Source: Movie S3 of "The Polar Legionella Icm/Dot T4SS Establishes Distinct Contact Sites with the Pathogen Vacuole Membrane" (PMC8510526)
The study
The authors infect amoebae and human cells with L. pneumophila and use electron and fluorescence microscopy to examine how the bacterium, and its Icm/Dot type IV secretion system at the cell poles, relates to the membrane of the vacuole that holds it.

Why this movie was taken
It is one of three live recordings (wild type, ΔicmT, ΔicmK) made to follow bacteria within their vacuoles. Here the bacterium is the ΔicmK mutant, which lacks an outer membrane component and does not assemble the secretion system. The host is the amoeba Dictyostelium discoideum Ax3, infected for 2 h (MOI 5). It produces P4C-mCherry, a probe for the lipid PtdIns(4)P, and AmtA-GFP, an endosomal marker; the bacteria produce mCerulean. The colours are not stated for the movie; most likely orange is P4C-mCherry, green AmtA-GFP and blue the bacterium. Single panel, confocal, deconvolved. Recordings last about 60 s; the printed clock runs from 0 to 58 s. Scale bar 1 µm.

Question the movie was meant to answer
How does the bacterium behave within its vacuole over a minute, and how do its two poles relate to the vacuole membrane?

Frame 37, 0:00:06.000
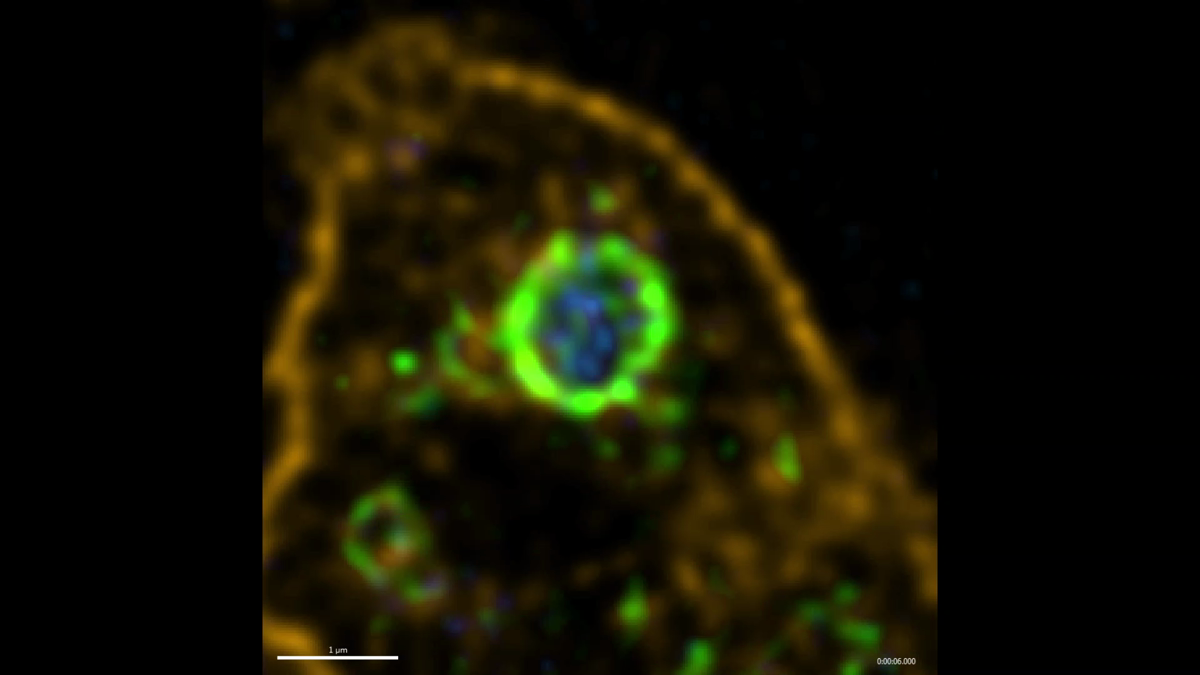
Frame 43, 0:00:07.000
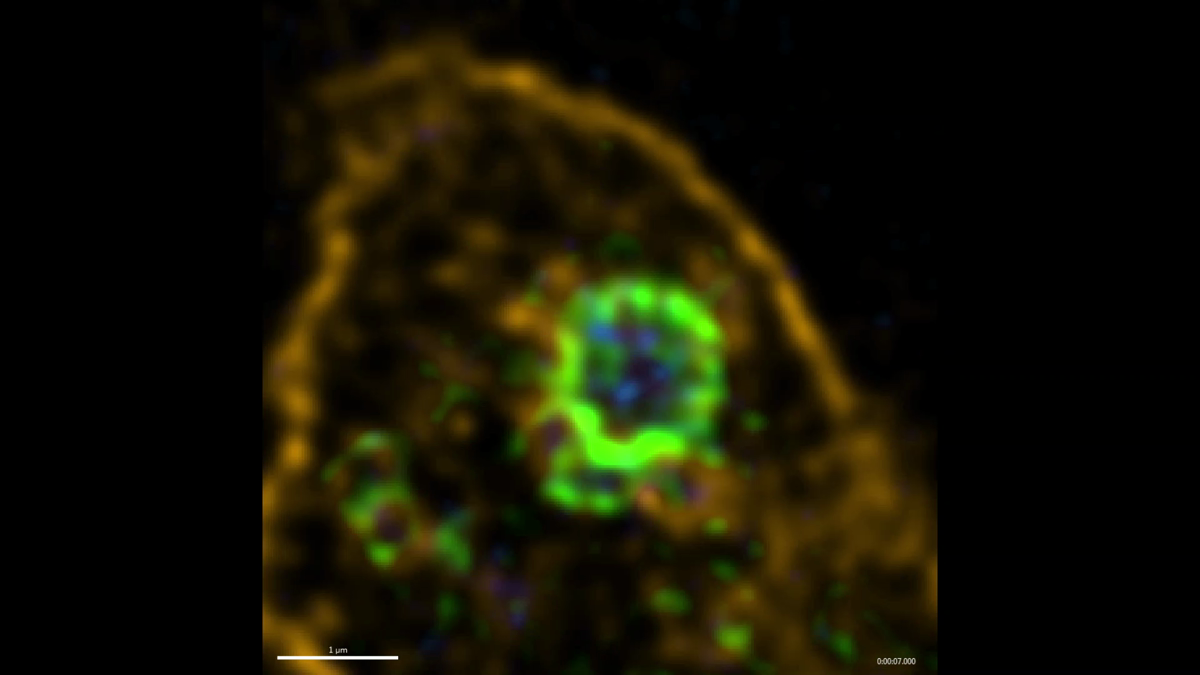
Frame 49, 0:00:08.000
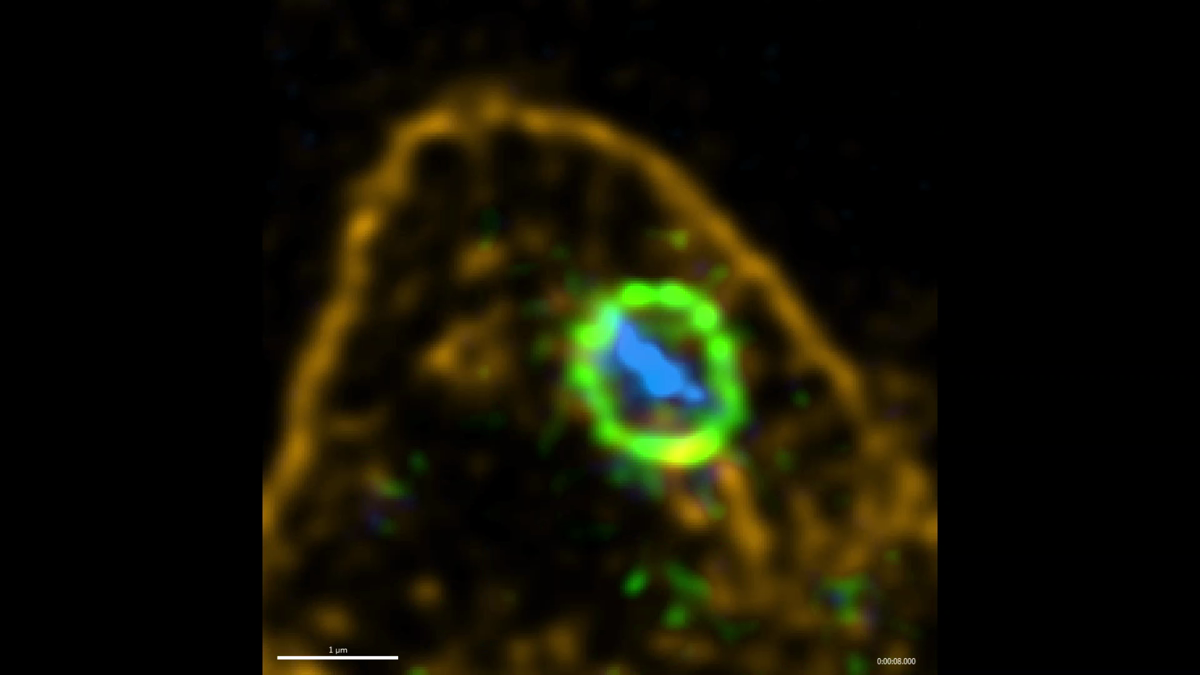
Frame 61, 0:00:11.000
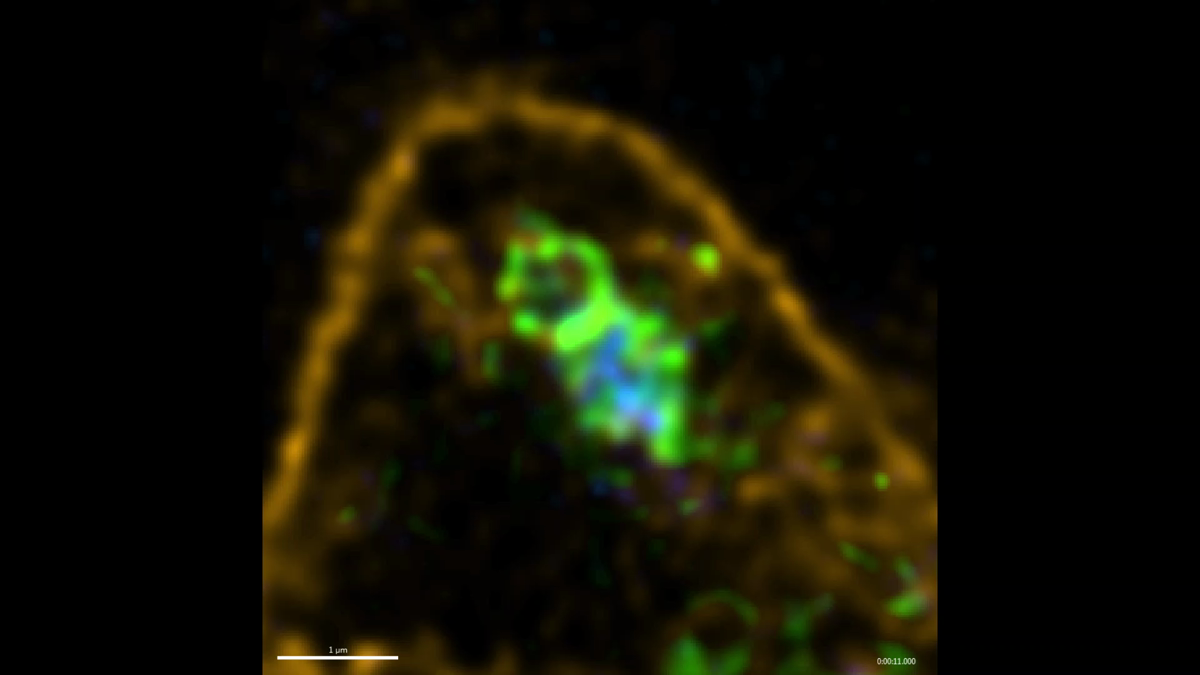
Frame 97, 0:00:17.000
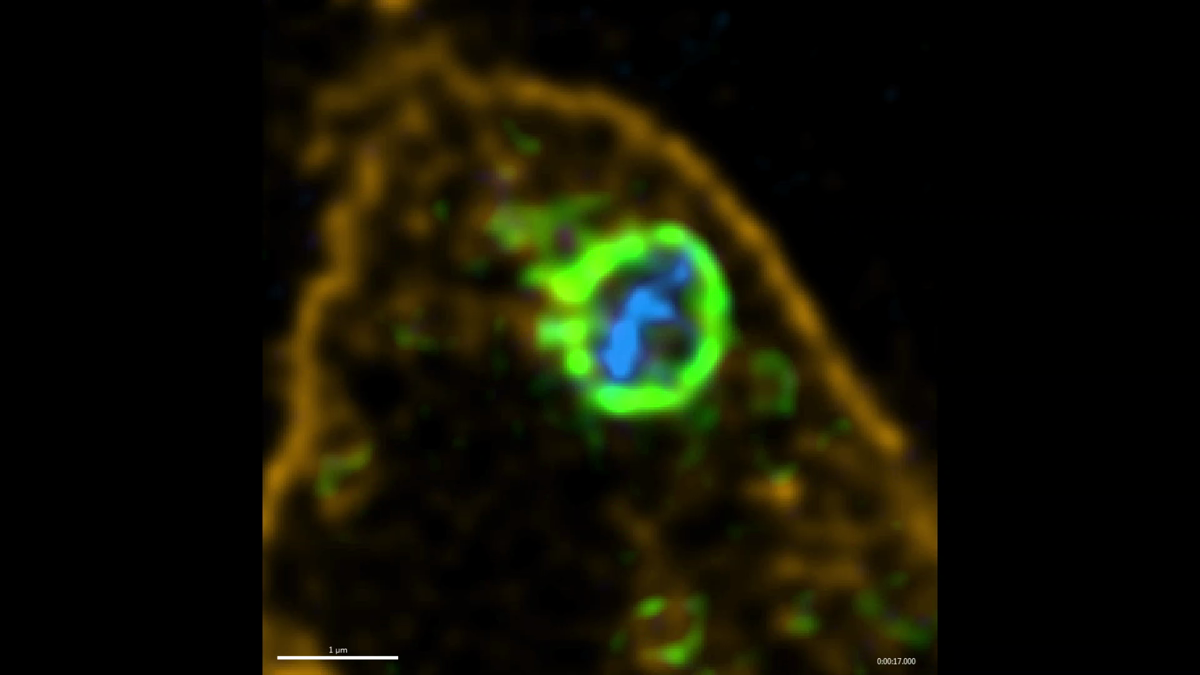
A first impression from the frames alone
The rod dims to mottled signal while the vacuole still shows a near full-size AmtA ring, which a tight spherical vacuole cannot easily explain. Seen: at 6-7, 19-21, 41 and 49 s the AmtA ring is about as wide as when the rod is bright, and sharp at 6 and 41 s, yet mCerulean is only dim spots spread over the lumen. At 51 s it is almost absent in a slightly smaller ring. Inference: a rod about 1.3 µm long and taken as about 0.5 µm thick, inside a sphere about 1.4 µm across, can sit only about 0.2 µm off centre. Any near-equatorial section should therefore cut it, the more so given confocal axial blur. The notes' explanations (tumbling, off-centre cut) strain against this geometry. The vacuole may extend well beyond the plane in depth, leaving the rod room to lie above or below. Otherwise the channels may not have been recorded at the same instant or depth, or the mCerulean signal itself varies. The answer decides whether the 'tight fit' explanation of bipolar proximity holds, so it bears directly on the movie's question.

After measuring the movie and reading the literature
Focus shifts probably make the bacterium fade
In a one-minute recording of one Legionella mutant bacterium, the rod fades to specks inside a nearly full-size vacuole outline, probably because the single thin imaging slice moves off a rod lying to one side in depth, which a small round vacuole would allow.

A Legionella ΔicmK rod sits in a small AmtA-positive vacuole. The first reader saw it fade to specks while the outline stayed nearly full size, and argued that a tight sphere could not easily allow this. The fading is real; the geometric argument is not supported. No depth or raw data exist here, so every statement about depth is inferred, from one vacuole.

Seen: in 8 of 54 true time points, forming four episodes, rod signal falls to 5.8-10.7 against a bright median of 16.7. In 7 of the 8 the ring is 1.19-1.25 µm, as when bright (1.25). At 51 s the ring is smaller, about 1.0 µm on a rough fit, and no rod-like signal remains. The dips at 41 and 49 s are mild. Recovery in one step rules out bleaching.

The main clue lies outside the vacuole. With it masked, three of four episodes begin and end with one of the seven largest changes, of 53, in the rest of the cell's image. Rod and cell changes correlate (rho 0.58; none of 52 circular shifts matches) and still do with those episodes' bounding steps removed (0.40). At 51 s the cell image departs and returns. A shift of the imaging plane relative to the cell is the simplest reading.

Several results go against it as a complete account. The episode at 20-23 s is not bounded by large cell changes, and an end-on-looking rod follows, so rotation is favoured there. Two large cell changes had little effect on the rod. Ring diameter does not track rod signal overall. The link is absent in wild type (rho -0.04), where the rod also dims in a constant ring, and not significant in ΔicmT (0.24).

Why can the ring stay wide? A sphere's outline hardly changes near its equator, while rod signal falls steeply. In a 1.4 µm sphere with a 1.2 x 0.35 µm rod against one face, sections up to 0.3 µm past the equator keep 90-100% of ring width but 5-47% of rod signal; the reader's larger rod falls to 16-31% at 90-96% ring width (assumed sizes and blur). In line with an off-centre rod, 13 of 14 small-ring sections show it bright. An elongated vacuole is possible, not required. A one-third-step channel delay is disfavoured by a test that recovers an injected one.

The specks probably reflect deconvolution of weak light; the same software erases weak structures so that they blink (PMC5553083).

The source paper prints only ΔicmK points with a visible rod (Fig. 3A) and states no rule, in passages read, for out-of-plane movie frames. About 9 s of this minute cannot be scored for polar contact; effect on the published times is untested. Raw z-stacks would settle it.

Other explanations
Rotation of the rod, without focus change (about 20% as main cause; favoured for t18-22, 1 of 4 episodes, followed by an end-on rod at t22-28). Against, elsewhere: it would not change the rest of the cell. In wild type, where rod and cell changes are unrelated, rotation is the likelier reading, untested.

Vacuole elongated in depth (allowed, not needed; about 5%): the sphere model suffices, but depth was not measured.

Channel delay (about 2%): cycle time fits three sequential 512-line scans, an inference; order is not stated. Measured slope is -0.01 step (95% CI -0.23 to 0.24, n=24). An injected one-third-step delay is recovered as 0.32 (0.07 to 0.54), so a lag that size is disfavoured; smaller lags are not. A depth offset between channels is untested.

Change in mCerulean, bleaching or lysis (under 2%): full recovery in one step.

Deconvolution (cause of the mottled look, likely but untested without raw data): erasing of weak signal by this software is published (PMC5553083).

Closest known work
Nearest opened: PMC5553083. Huygens CMLE erases weak confocal structures so that they blink between movie frames. Same software and algorithm, similar Leica confocal settings; differs in being yeast organelles, with low signal rather than focus as the cause. Left as new: only that the dimming of this one rod goes with whole-cell image changes, a property of this recording.

PMC8510526 (source, opened): same recording, dimming not mentioned in passages read.

PMC6299486 (opened, Methods passage only): live Legionella vacuoles with four z-slices for one figure, so volumes are feasible; no rod-dimming result in what was returned.

PMC10259473, PMC6067846, PMC7025538: search hits only, not opened. No closer paper in the searches.

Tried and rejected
- Ellipse fit locked onto the neighbouring vesicle at t10, t11, t15; replaced by a polar fit, still rough in cap sections and at t46.
- Ring diameter against rod signal: none (rho 0.18).
- Hand-picked dim and cap groups were partly circular; replaced by a ring-only rule: 13 of 14 small rings bright, t46 the exception.
- Unmasked excursion score included the vacuole; repeated masked with shifts allowed: t46 and t38 still first and second, t46 weaker (0.17 against 0.29).
- Link resting on a few events: weaker but kept on removal (0.40-0.53).
- In-plane vacuole displacement: unrelated to rod change (rho 0.16, P=0.24).
- Wild type and ΔicmT as comparisons: link absent (-0.04) and not significant (0.24), so it is not general.
- Channel lag: not found; the test recovers an injected lag.

